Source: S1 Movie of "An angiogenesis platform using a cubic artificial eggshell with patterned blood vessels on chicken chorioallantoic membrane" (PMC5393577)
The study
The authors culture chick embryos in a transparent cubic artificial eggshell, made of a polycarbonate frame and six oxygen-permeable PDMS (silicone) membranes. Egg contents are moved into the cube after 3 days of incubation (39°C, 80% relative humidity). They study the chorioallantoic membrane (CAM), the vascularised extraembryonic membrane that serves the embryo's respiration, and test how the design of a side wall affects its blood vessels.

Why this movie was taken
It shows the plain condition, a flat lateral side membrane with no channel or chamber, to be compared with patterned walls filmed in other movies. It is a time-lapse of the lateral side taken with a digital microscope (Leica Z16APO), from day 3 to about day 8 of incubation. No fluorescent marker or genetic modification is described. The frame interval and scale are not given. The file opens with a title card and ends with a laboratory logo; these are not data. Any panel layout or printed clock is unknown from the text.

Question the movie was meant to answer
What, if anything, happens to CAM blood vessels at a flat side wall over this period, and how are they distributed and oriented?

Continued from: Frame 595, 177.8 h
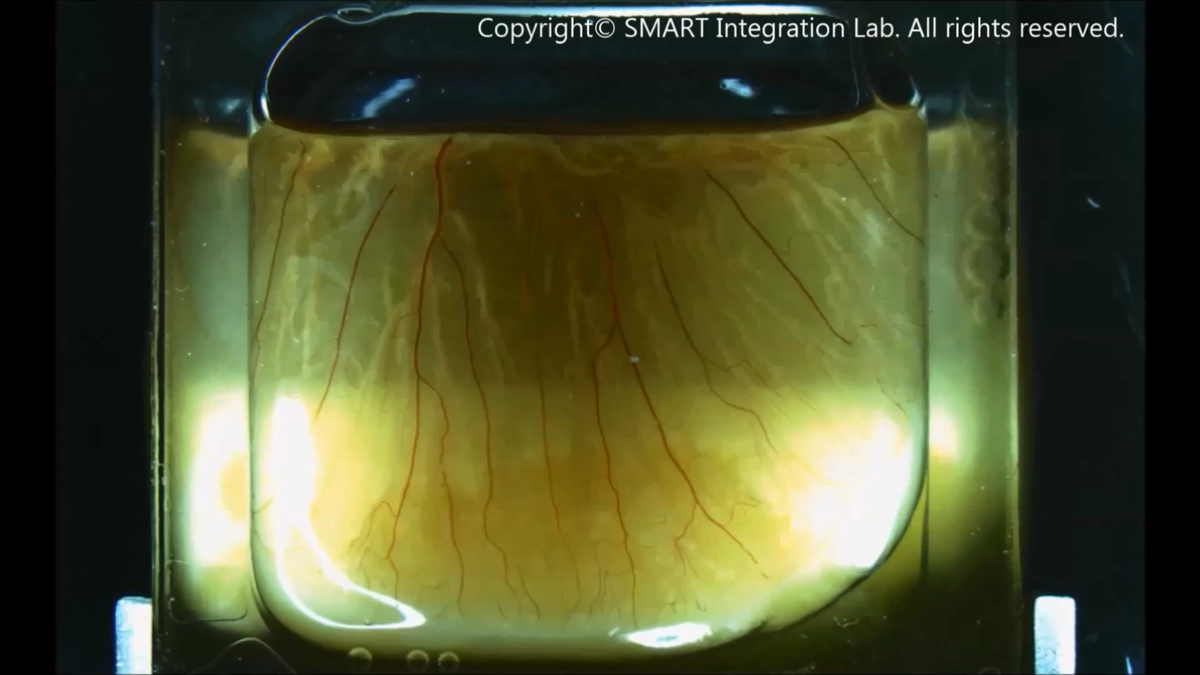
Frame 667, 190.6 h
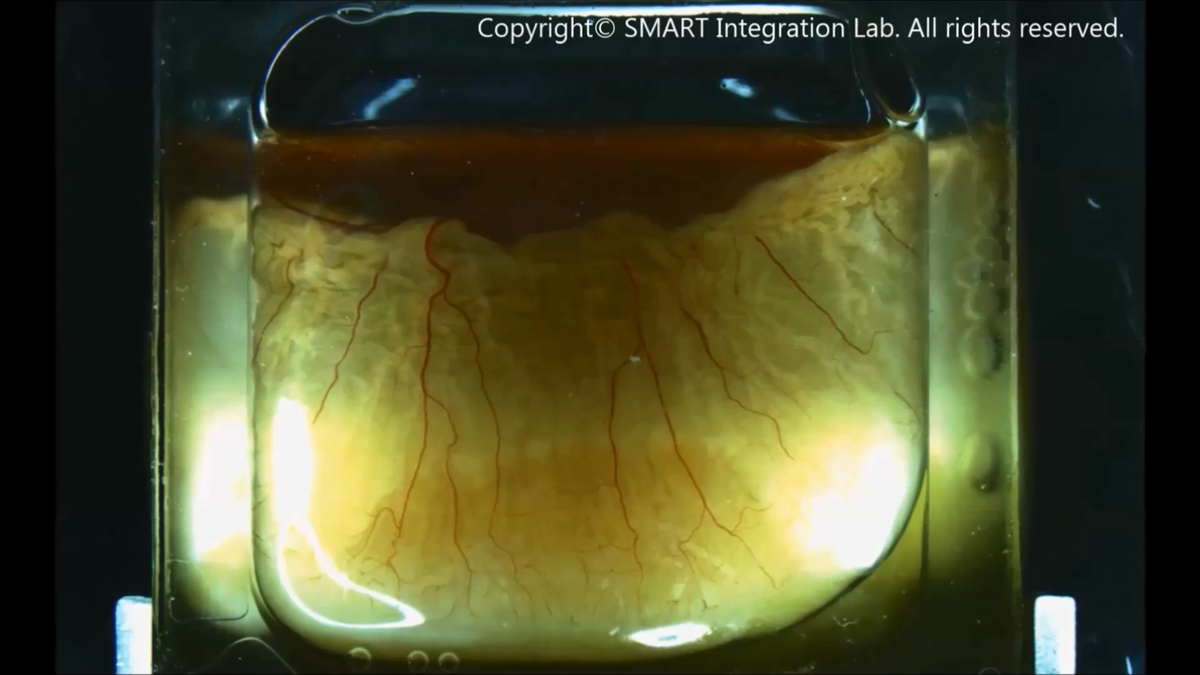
The yolk sac's vascular sheet collapses from the top, while a dark, level-topped layer opens above it. The layer starts as a thin sliver under the surface, deepens quickly in the middle, then reaches one corner as the tissue comes away there; the opposite corner stays attached. Displacement shrinks downward: upper forks descend, the lowest branches hardly move, and the most prominent trunk buckles into an S. This is slack tissue being compressed or losing support above, not vessels growing, and its lower part still seems held at the wall.

The layer absorbs light somewhat as blood does, so bleeding into fluid is possible. However, a similar reddish-brown layer also opens above the sinking sheet of the patterned-wall embryo, where it is translucent and large vessels arch across it. That recurrence favours a vascularised fluid compartment, probably the expanding allantois with its young CAM, which could press the yolk down. A thin dark arc in the freed corner here may be a membrane edge or vessel, but no branching CAM network is visible, so the identification is not proved.

The main trunks remain blood-filled and radial, while a central fine vessel fades. Retained blood does not prove flow, so the embryo's viability is uncertain.

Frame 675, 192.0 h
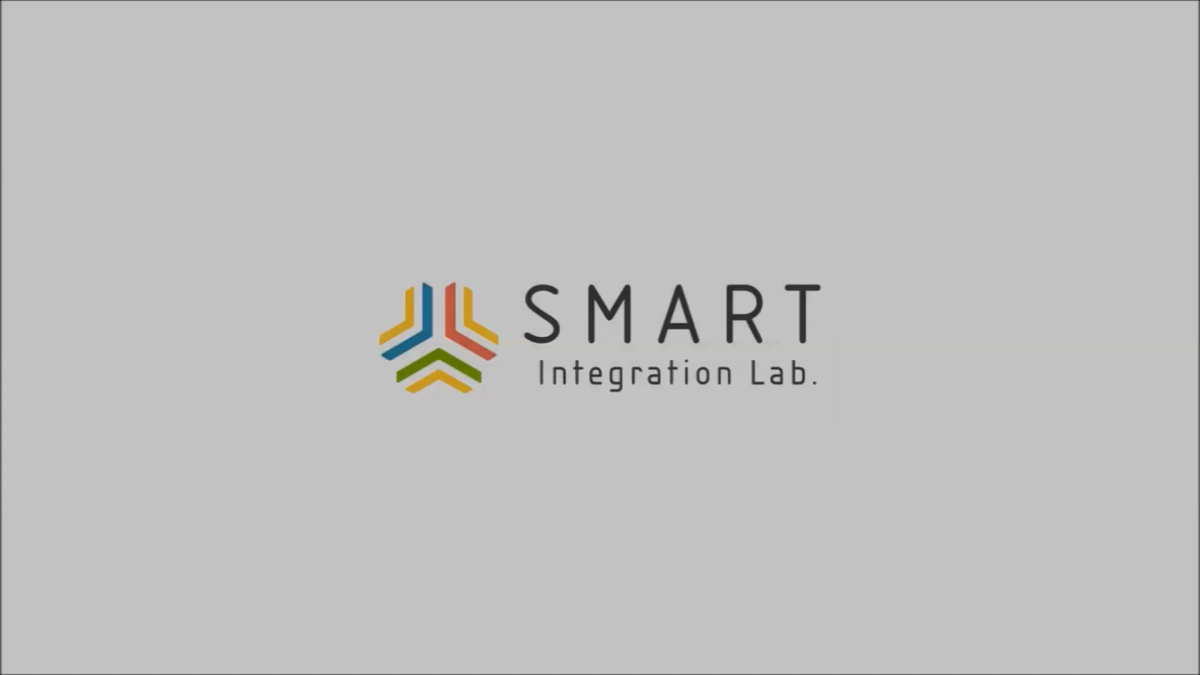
The embryo and its membranes have gone out of view for good: the closing logo replaces the tissue, so the vessels' disappearance is not regression, and the last 1.4 h are not developmental time.

The last tissue view therefore stands as the endpoint, probably near day 8. At this flat wall, a blood-filled vascular sheet spread down from above as a radial fan, with no sign of gathering along any feature of the wall. Its early bordering vessel and its spread over the yolk favour the yolk sac. The authors set out to study the CAM, but no allantoic edge or second vessel layer ever became clear, so CAM colonisation here remains unproven.

The late collapse of the upper sheet is not fully explained. Bleeding would probably mean a failing embryo, whereas allantoic expansion would be normal growth. A similar layer crossed by large vessels in the patterned-wall embryo makes allantoic expansion more likely, but no later tissue frame can confirm it here.

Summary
The early chick embryo breathes and feeds through extraembryonic circulations: first the yolk sac, later the CAM. In normal eggs, yolk sac vessels spread over the yolk behind a marginal vessel, the terminal sinus, while flow remodels them into trees.

Labels include title cards (72.0–93.4 h) and the closing logo (192.0 h), so they order events but do not date them. At 99.1–104.4 h no blood-filled vessels crossed the yolk face, while a pale layer, probably subembryonic fluid, deepened. By 119.7 h a blood-filled sheet had come over the top, with parallel branches inside a thin bordering vessel; it paused, then resumed by 123.6 h. From 139.3 to 158.9 h it spread down most of the yolk, its trunks darkening, forking and fanning out; growth, stretching and sliding probably all contributed, and the lower sheet rocked up and down. By 174.2 h it neared the lowest yolk, slowed and stopped rocking, and fine vessels faded. It then mainly deformed (177.4–177.8 h). By 190.6 h its upper part had slumped beneath a new dark layer.

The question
The movie answers this partly. Vessels do reach the region facing a flat wall. They arrive from above as a connected sheet (119.7 h) and become a broad, downward fan of forked trunks across nearly the whole width (158.9 h), reaching almost the lowest yolk (174.2 h). This matches the group's earlier cubes: no vessels on the side membrane at day 3, near-complete spread after 7-day development [PMC4359160]. The vessels show no gathering or alignment attributable to the wall; their direction fits spread from an embryo above. In the patterned-wall movie, tissue fills a channel and a vessel runs crosswise along it, an orientation not seen here. The bordering vessel and spread over the yolk suggest yolk sac, so whether these are CAM vessels is not answered: no allantoic edge or second layer became clear. Contact with the wall is inferred, and with one embryo filmed per wall, the effect of flatness is barely tested.

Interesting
1. The sheet may be mainly yolk sac. If so, wall patterns might act on a different circulation from the one intended. I am fairly confident early on (123.6 h), less so later, when CAM could overlie it. Tracing vessels to vitelline or allantoic stalks by dye injection, with optical sectioning, would test this.

2. The lower sheet rocks reversibly while it spreads, then becomes still (158.9–174.2 h). The rocking is clear; its source, perhaps embryo or amnion movement, and the cause of its end, perhaps confinement at the wall, are guesses. Faster filming with a top view, and pharmacological immobilisation of the embryo, would test them.

3. The upper sheet slumps and a trunk buckles as the dark layer opens, while the lower sheet seems held (190.6 h). The slump is clear. A similar layer, crossed by large vessels, in the patterned-wall embryo favours allantoic expansion over bleeding, with moderate confidence. Heartbeat recording, fluid sampling for haemoglobin and top-view imaging, repeated across embryos, would distinguish them.

